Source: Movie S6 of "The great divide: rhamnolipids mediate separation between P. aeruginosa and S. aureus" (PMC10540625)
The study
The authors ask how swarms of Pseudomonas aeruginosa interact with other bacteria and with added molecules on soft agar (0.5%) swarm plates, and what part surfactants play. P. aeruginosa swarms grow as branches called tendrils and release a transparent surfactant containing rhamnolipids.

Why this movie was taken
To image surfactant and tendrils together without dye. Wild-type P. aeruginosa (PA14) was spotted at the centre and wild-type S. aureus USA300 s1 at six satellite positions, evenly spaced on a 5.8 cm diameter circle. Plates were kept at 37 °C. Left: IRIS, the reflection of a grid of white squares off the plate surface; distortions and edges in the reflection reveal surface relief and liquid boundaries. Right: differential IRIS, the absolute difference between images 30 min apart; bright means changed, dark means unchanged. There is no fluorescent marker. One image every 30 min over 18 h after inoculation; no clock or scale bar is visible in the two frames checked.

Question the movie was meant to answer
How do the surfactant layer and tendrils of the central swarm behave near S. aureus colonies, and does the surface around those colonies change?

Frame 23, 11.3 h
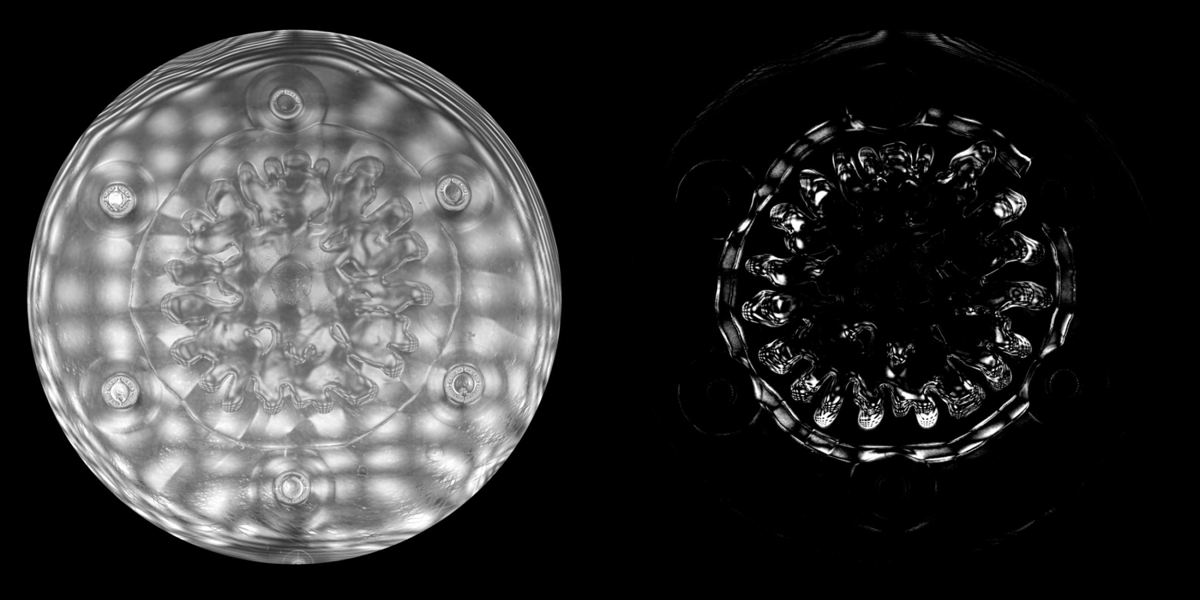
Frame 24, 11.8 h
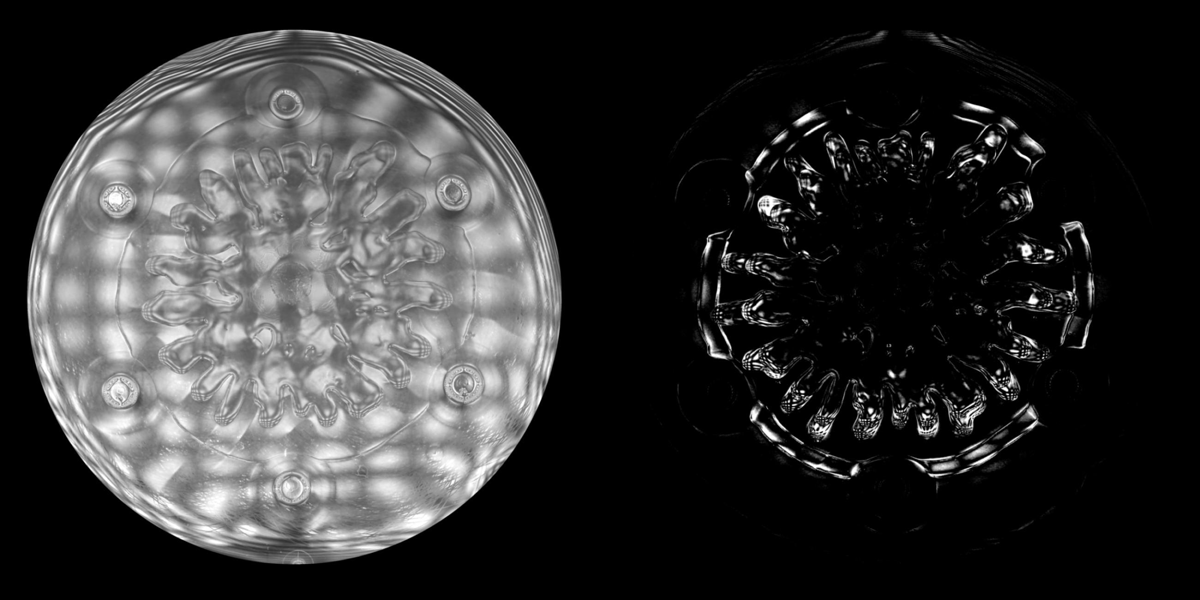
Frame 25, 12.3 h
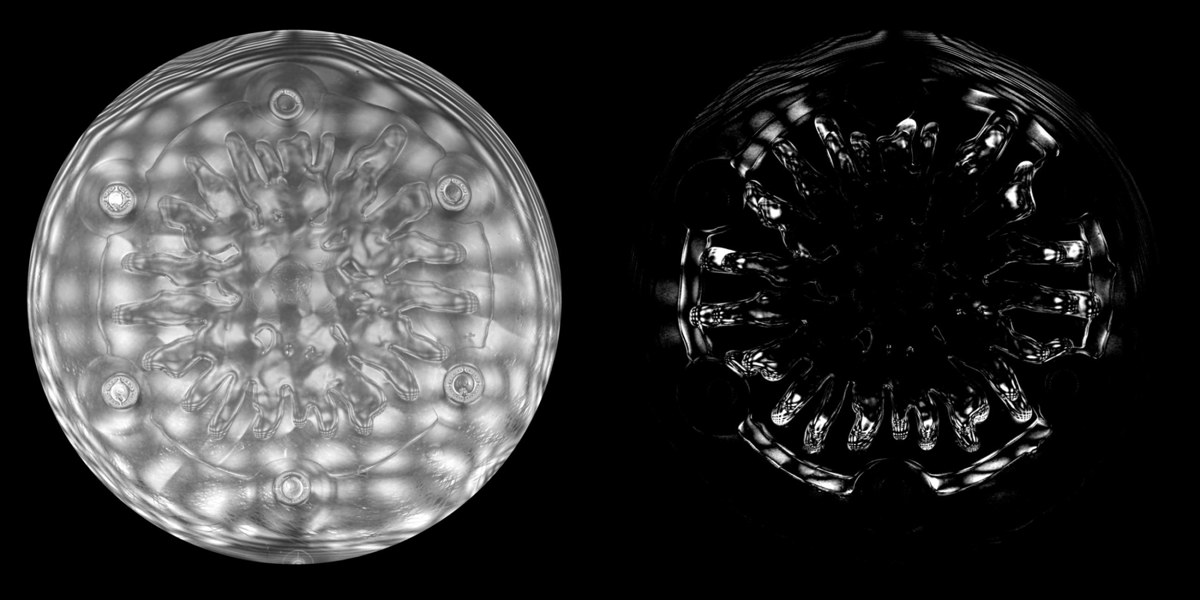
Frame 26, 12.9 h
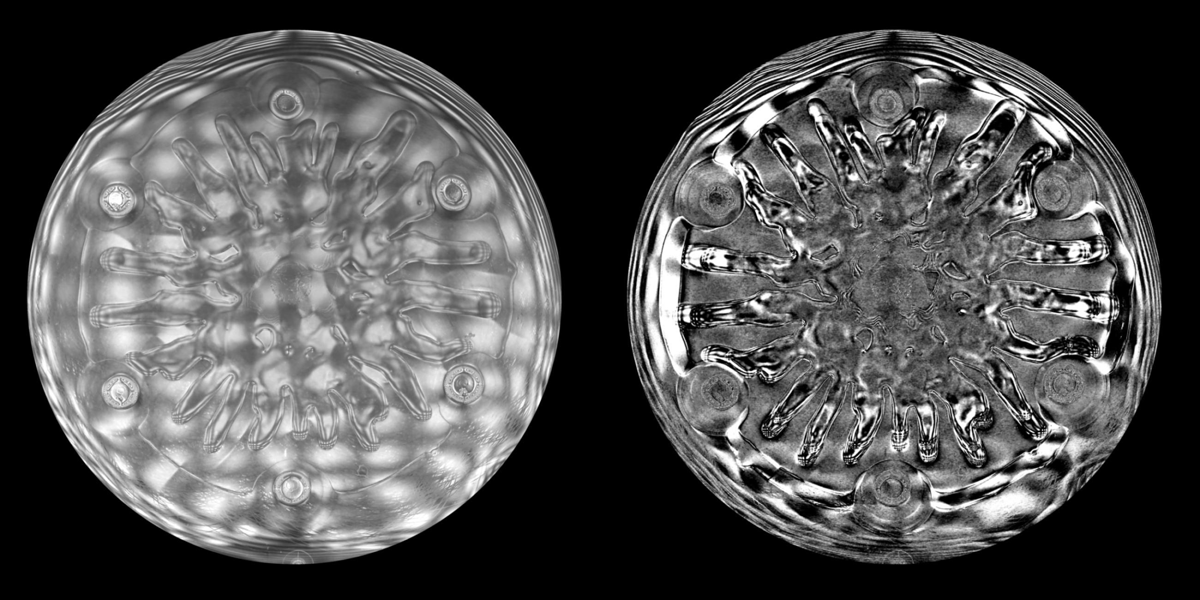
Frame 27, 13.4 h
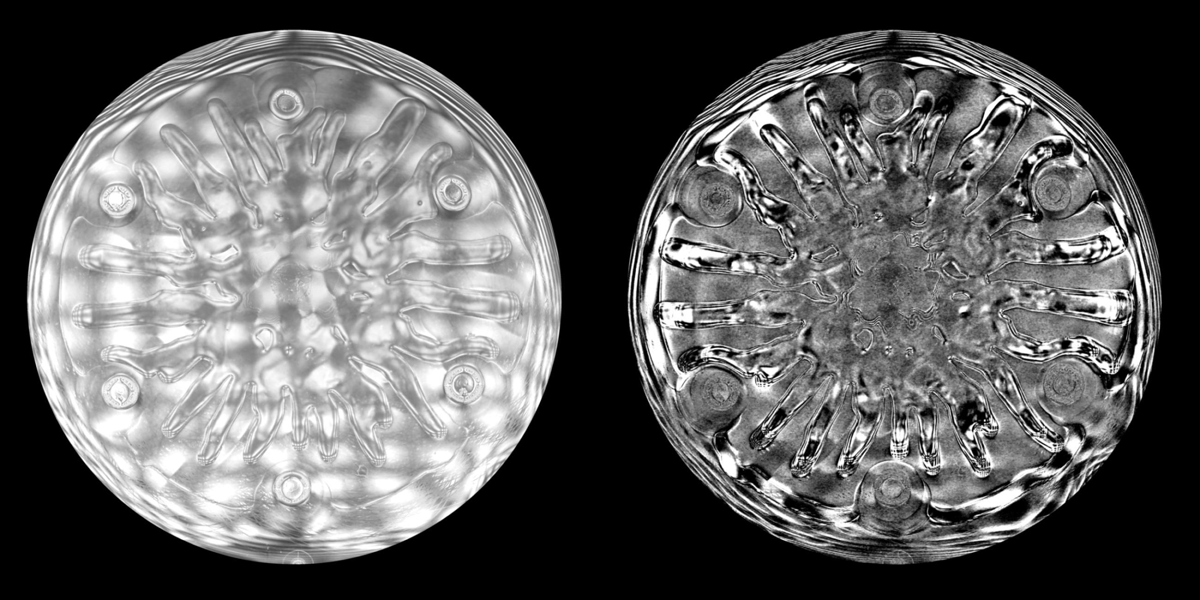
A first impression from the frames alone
The S. aureus zone yields only where PA14's film touches it, without bulging elsewhere, which a freely flowing surfactant film would not easily do. Seen: after contact the swarm-facing edge moves from about 6 to 4 mm from the colony centre, while the far edge stays at 6-7 mm until the film wraps around hours later, then also moves inward. Inference: a mobile surface film squeezed on one side should equalise its pressure and bulge on the free side, but no bulge is evident. The zone may be a viscous or gel-bound layer, its surfactant may dissolve or mix locally, or the ring may be an agar-water pattern erased by wetting. This complicates my earlier two-film reading.

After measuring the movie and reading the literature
Staph surface zone retreats only where touched
On one plate, the ring around each of six Staphylococcus colonies gave way first on the side the Pseudomonas surfactant reached first, and in the four colonies where the untouched far side could be measured it did not bulge as a freely sliding liquid film of fixed thickness should; why is untested.

Limits first. This is one plate with six S. aureus colonies and no independent S. aureus movie among the four others opened. The deciding tests of mechanism (tracers, film thickness, PSM mutants in time-lapse) cannot be run here, and no artificial bulge was injected to calibrate the tracker. Fig S6C and Fig S7B, which show this experiment, were not opened and no calls remain.

Each colony surrounds itself with a faint ring that creeps outwards, to about 5-6.7 mm from its centre, before the Pseudomonas surfactant front arrives. In 6 of 6 colonies the swarm-facing edge turns back first (frames 22-24), the flanks next, and the far edge 3-4 h later. In 4 of 4 colonies unwrapped into polar maps, the retreat ends at the junction between the front and the ring; the angles were read in one.

In the 4 of 6 colonies with clean far-side tracking, the mean far-edge deviation from its earlier course was -0.003 to -0.022 mm at frames 23-26, with 0.03 mm noise per reading. A film conserving area would have bulged by 0.5-1.55 mm by frame 25, estimated in three colonies. So a freely sliding film of fixed thickness is unlikely here. The far edge is not static, as the first reader wrote; it goes on creeping.

Several measurements go the other way. Colony B, excluded for its rim pattern, shows a positive excess of up to 0.49 mm under one fit and a deficit under two others. Colony LR's far edge briefly speeds up at frames 24-25. Near and flank sectors in three colonies show 0.03-0.09 mm excess around contact. These are small or fit-dependent, but they keep weak lateral pressure possible.

Growth is closer to linear in radius squared than in radius in 18 of 18 sector groups, sometimes marginally, with a tracker that favoured decelerating curves; late far edges fall below the law. An agar-carried zone fits, as does a film fed at constant thickness. A stiff film that thickens or drains, or a ring hidden beneath the overrunning film, is also open.

A delta-rhlAB droplet was disturbed across much of its face after one-sided contact, so the imaging can show non-local responses; the authors describe this as merging.

The source paper, the nearest known work, already reports the outward fluidic boundary and deflection, and suggests movement through agar. What remains as new, in the parts read, is the contact-ordered retreat of that boundary and the missing far bulge.

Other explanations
(a) Viscous, pinned or fibril-stiffened film that thickens or drains where compressed: about 25%. For: the paper finds PSM-dependent fibrils 1.5-3 mm out; small flank excesses of 0.03-0.09 mm. Against: 15-34% of zone area lost by F25 in 3 of 3 colonies estimated, with little far movement. Thickness is unmeasured, so not excluded.
(b) Overrun or optical erasure: PA14 film covers a ring that persists unseen: about 20%. For: the old line vanishes in touched sectors. Against: the new line stops outside the colony and joins the ring at a cusp. Needs tracers; could not be run.
(c) Freely flowing film of fixed thickness that equalises pressure: about 4%. Predicts 0.5-1.55 mm bulge; not seen in 4 of 4. For: B's quadratic excess and LR's speed-up, both weak.
(d) Artefact: about 1%. Drift at most 0.3 px and ordered timing in 6 of 6.

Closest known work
Nearest, opened: PMC10540625 (the source). Same movie; reports the outward fluidic boundary, deflection and the agar-movement idea. Left as new: the boundary's local, contact-ordered retreat and the missing far bulge, not the agar idea.
PMC10327653 (keyword passages read): IRIS of PA14 swarms, surfactant and tendrils move together; S. aureus only as upcoming work.
PMC4850448 (keyword passages read): S. aureus draws water from soft agar and PSMs let it flow; no encounter with a second surfactant.
PMC5056675 and PMC10802355 (search abstracts only): PSMs in S. aureus spreading; PA using S. aureus surfactants for motility.
Deforet 2023 (rhamnolipids flow through agar): known only as cited in the source, not opened.

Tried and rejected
Far-edge bulge numbers for B (+0.09 to +0.49 mm) and LL (-0.09 to -0.50 mm) under the quadratic: rim pattern, left out and reported. Linear extrapolation rejected as a null because creep was already slowing; it gives deficits, not excesses, in all six far sides. PDMS circle fits, meant as a mobile-liquid control: no consistent contact-linked shift, so no positive control from them. The delta-rhlAB droplet as a non-local control was checked closely in one droplet only and is qualitative; it is a raised, different object. Not run: injected-bulge recovery, tracers, thickness, PSM mutants under time-lapse. Six literature searches, not seven as first stated. Movie S1 not opened.

